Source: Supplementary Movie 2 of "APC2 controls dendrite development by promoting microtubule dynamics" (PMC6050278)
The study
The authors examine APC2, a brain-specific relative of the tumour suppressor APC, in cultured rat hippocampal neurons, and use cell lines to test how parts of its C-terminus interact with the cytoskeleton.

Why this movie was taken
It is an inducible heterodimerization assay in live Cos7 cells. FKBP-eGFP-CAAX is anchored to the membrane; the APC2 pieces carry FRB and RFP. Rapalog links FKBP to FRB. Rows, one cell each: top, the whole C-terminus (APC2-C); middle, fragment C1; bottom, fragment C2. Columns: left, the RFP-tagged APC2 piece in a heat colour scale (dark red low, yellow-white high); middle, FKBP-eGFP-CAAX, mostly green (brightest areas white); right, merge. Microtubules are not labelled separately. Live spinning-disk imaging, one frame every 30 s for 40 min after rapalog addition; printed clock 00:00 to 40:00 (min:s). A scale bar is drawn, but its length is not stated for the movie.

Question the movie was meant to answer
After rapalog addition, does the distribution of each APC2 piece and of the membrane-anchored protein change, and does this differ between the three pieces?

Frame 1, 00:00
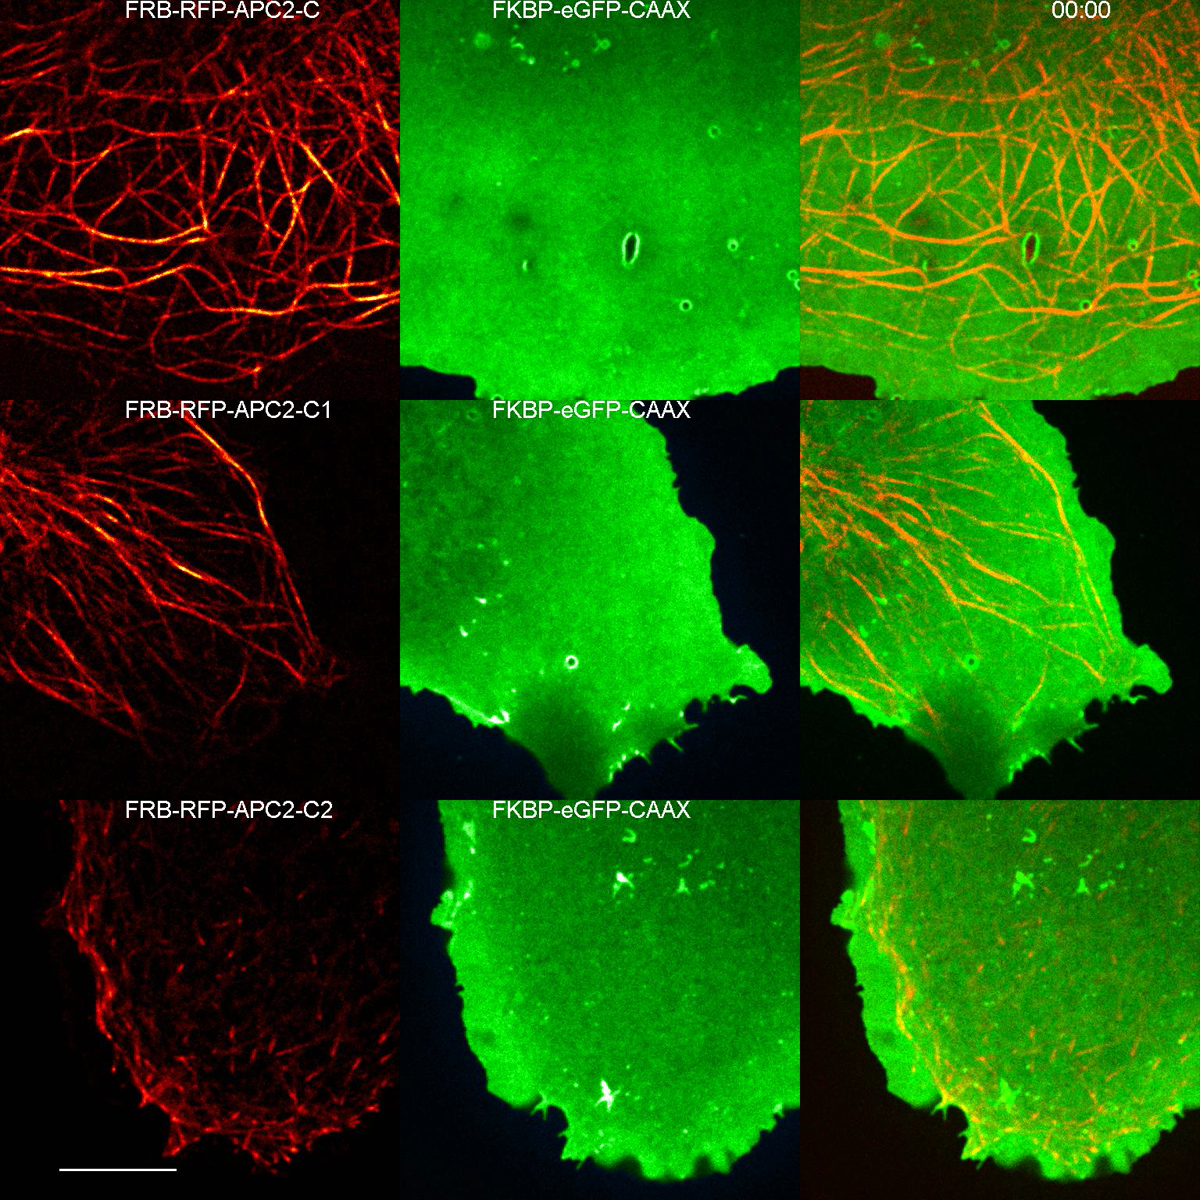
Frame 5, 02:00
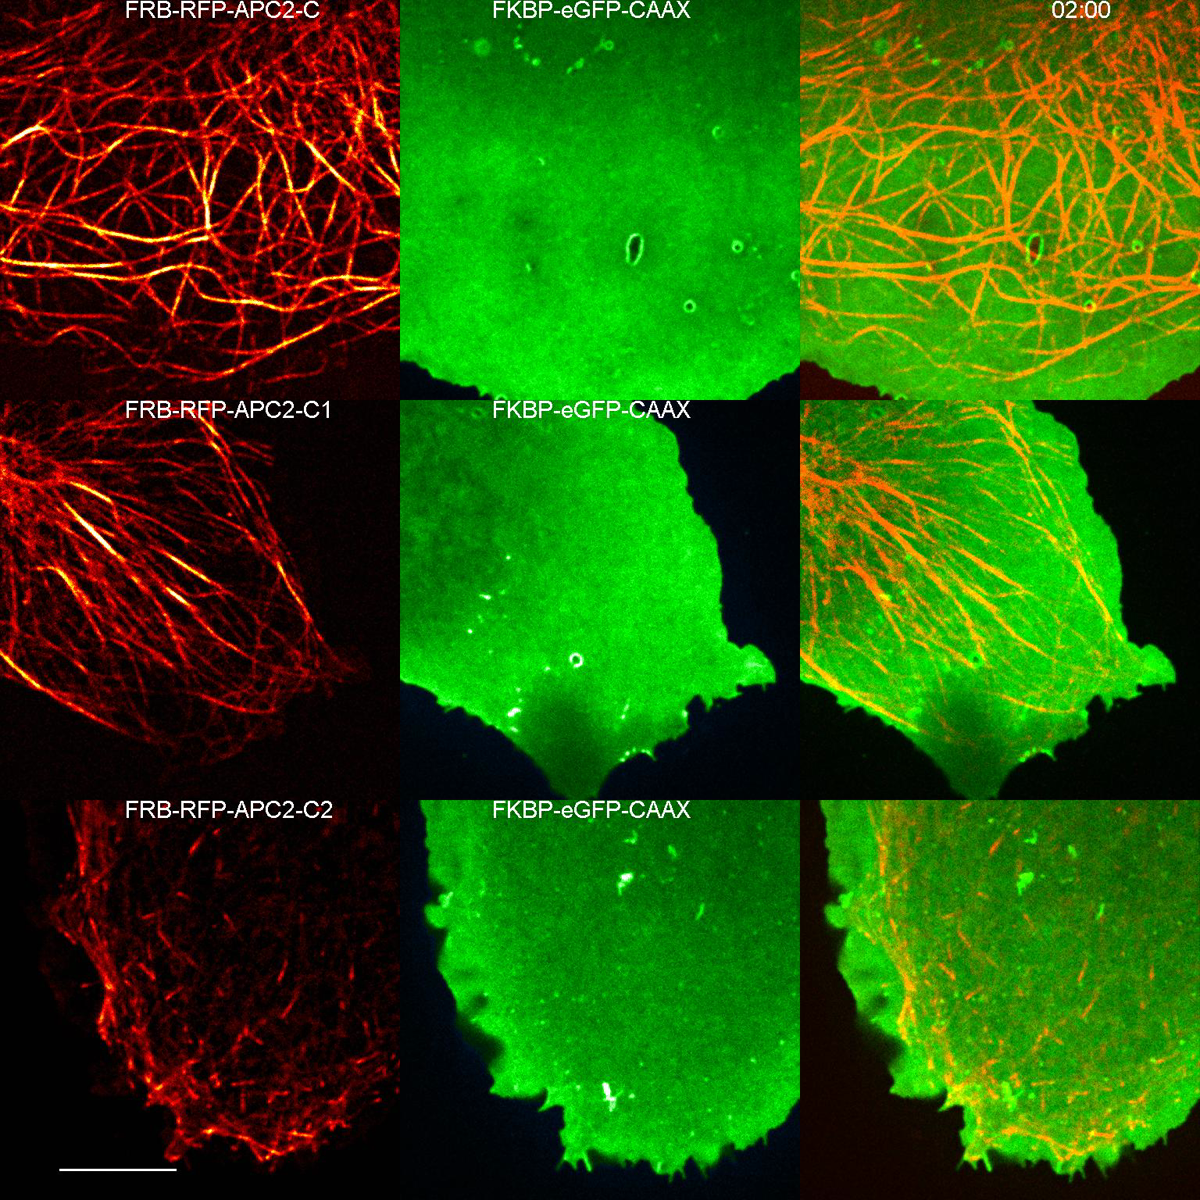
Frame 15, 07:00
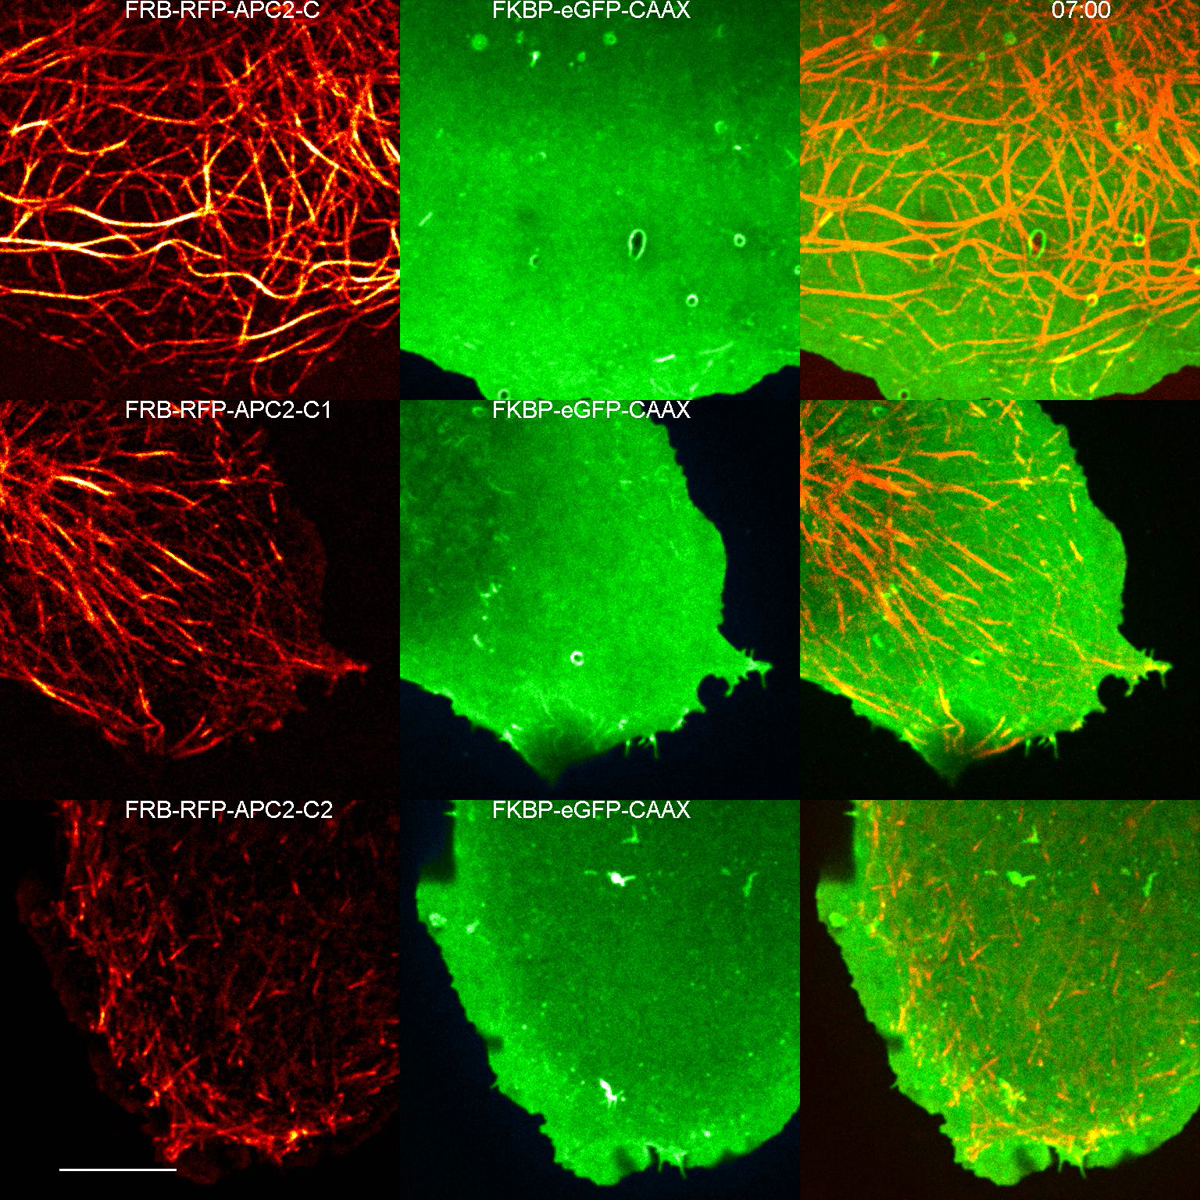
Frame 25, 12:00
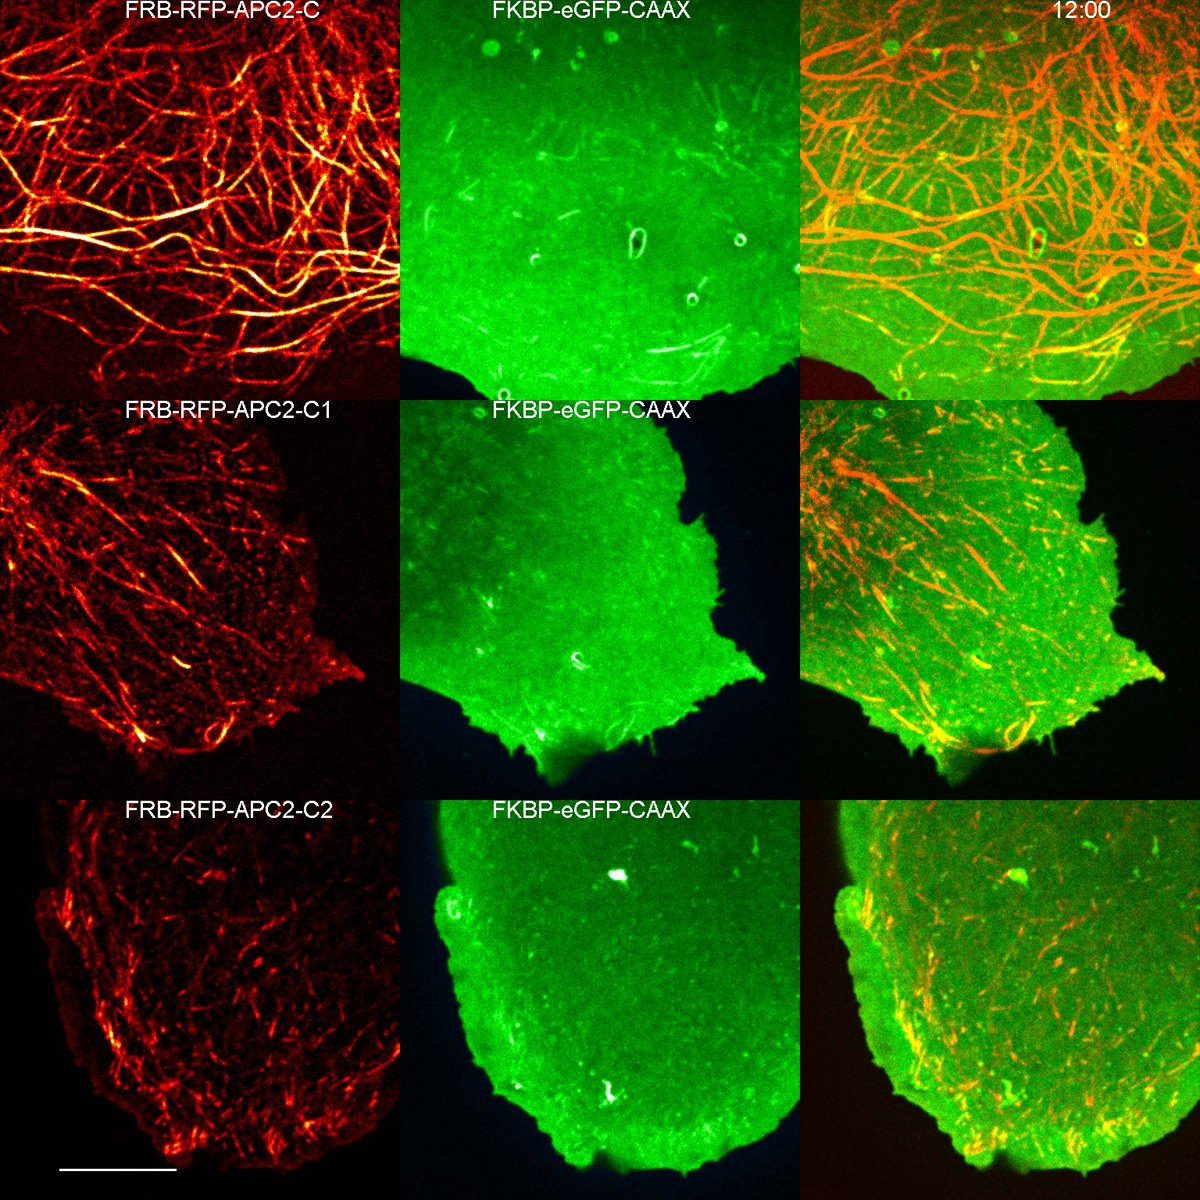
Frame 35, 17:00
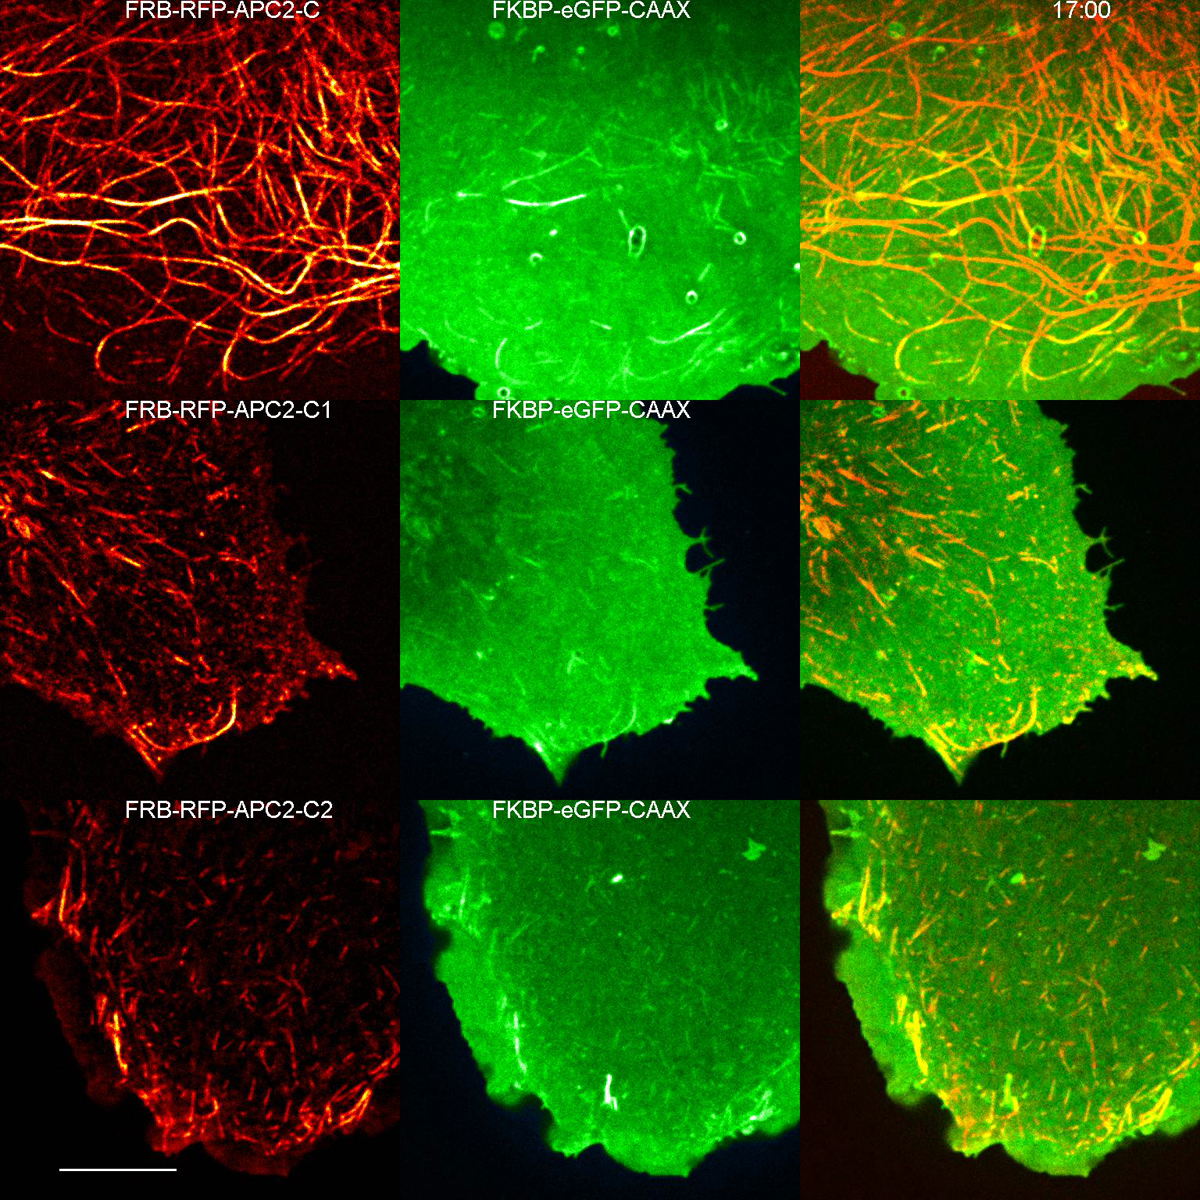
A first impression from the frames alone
Moving C2 dashes become standing dashes that lengthen. Frames: early C2 dashes appear in new places at every 30 s step, like growing microtubule tips. From about 16:00, and mostly by 26:30, they keep their place, carry matching CAAX, and some lengthen on the spot; one interior streak stays for the last eight minutes. Knowledge: tip comets normally turn over within seconds, so a tip label that stands still needs a change of state. Inference: membrane-coupled C2 may slow or hold growing ends, or may convert from tip-tracking to lattice binding once it is locally concentrated and linked to the membrane. Because it happens in the interior as well, crowding at the edge is not needed.

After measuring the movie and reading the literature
Membrane-linked microtubule tip protein stops moving
In the one cell filmed, a protein fragment that normally rides growing microtubule tips turned, after being chemically tied to the cell membrane, into dashes that stay put for minutes; the source paper already reports this and explains it as captured new microtubules.

Limits first. This is one C2 cell; there is no live rapalog-free movie, no EB3 or tubulin channel, and the other movie is unrelated. The cause therefore rests on the paper, not on these pixels. The claim that dashes lengthen fails as a trend: 17 of 28 long-lived dashes lengthen, p = 0.20.

What is seen is the arrest. APC2-C2 lacks the main lattice-binding part of APC2 and, without rapalog, moves with EB3 at growing ends. Early in the movie almost no interior dash is in the same place 30 s later; image correlation is 0.17. It climbs from roughly 10-15 min, to 0.34 in frames 31-40 and 0.72 at the end. The share of dash pixels covered through the next four frames goes from 0.8% to 38%. The rise holds at three thresholds and in 8 of 9 interior subwindows, and survives added noise. The membrane protein takes on the same pattern, with correlation rising from 0.03 to 0.74. Crowding at the edge is not needed. Even so, most linked objects late in the movie are still short-lived.

Two results counsel caution. Persistence also rises in the APC2-C row (0.122 to 0.344) and slightly in C1, so part of the change may be a general response to rapalog or imaging. CAAX dims and sharpness drifts, so a modest focus change is possible. Neither accounts well for C2 starting near zero and ending with the highest five-minute stability of the three rows.

The streak named by the first reader exists, frames 55 to 81, 26 to 72 px. It became long mainly when a second aligned dash on its inner side joined it. One example does not separate lattice spreading from merging.

The best explanation is capture: membrane-tied C2 holds EB-marked ends and pins new microtubule stretches. The tubulin and EB3 stains support microtubule identity. The SxLP-EB bond as the holding bond is untested in this assay. Lattice spreading may contribute, as membranes with EB-binding linkers do spread on shafts in vitro.

This is the authors' own published result: text, Fig. 6e with apparently this cell, and Fig. 6g with moving tracks before and standing dashes after rapalog. The reader found a true but already reported behaviour. The deciding test is fast live EB3 and tubulin with C2 after rapalog or vehicle, plus an EB-binding mutant of C2.

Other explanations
A) C2 also spreads along the lattice once linked to membrane: about 35% as a contributor, compatible with capture. For: 1 streak becomes far longer than a comet and extends inward; EB3 itself forms long dashes in the fixed rapalog cell. Against: median length barely changes, 17 of 28, p = 0.20.
B) Static C2 deposits not on microtubules while ends run on: about 5%. Against: tubulin and EB3 on the stretches. Not excluded live.
C) Focus shift or display change as main cause: about 5%. For: early network-like signal fades, CAAX dims, sharpness ratio drifts. Against: noise test, three thresholds, 8 of 9 subwindows, CAAX co-pattern.
D) Light damage or a general freezing of the cytoskeleton: about 10%. For: persistence also rises in APC2-C (0.122 to 0.344) and slightly in C1 (0.115 to 0.163). Against: at 5 min lag APC2-C is about 0 and C1 0.1 in frames 71-80 while C2 is 0.26, and those rows are also rapalog-treated, so they are not clean controls. Methods mention live ethanol treatment, but no such movie is supplied; fixed controls lack the CAAX pattern.

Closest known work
PMC6050278 (source, opened): same movie, observation and explanation. Nearest other paper, PMC7090928 (opened at passages): a membrane-bound SxIP linker with EB3 couples vesicle membrane to growing microtubule ends, and membrane spreads along shafts by adhesion; same kind of linkage, but reconstituted, and ends keep growing. PMC11443526 (opened at passages): an oligomeric tip binder left EB1 comet speed unchanged; not membrane-tethered. PMC3962350 (abstract only): Kif4-EB1 stabilises microtubules; endogenous, no induced tether. Left as new: only the inward extension of 1 streak and the measured time course.

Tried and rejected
Noise and scaling, repeats and drift, chance overlap, single-threshold or single-region effect. General lengthening tested and not supported. Kymograph length of the streak was unstable because it drifts and tilts. Searches for induced membrane tethering of tip proteins gave no closer match.

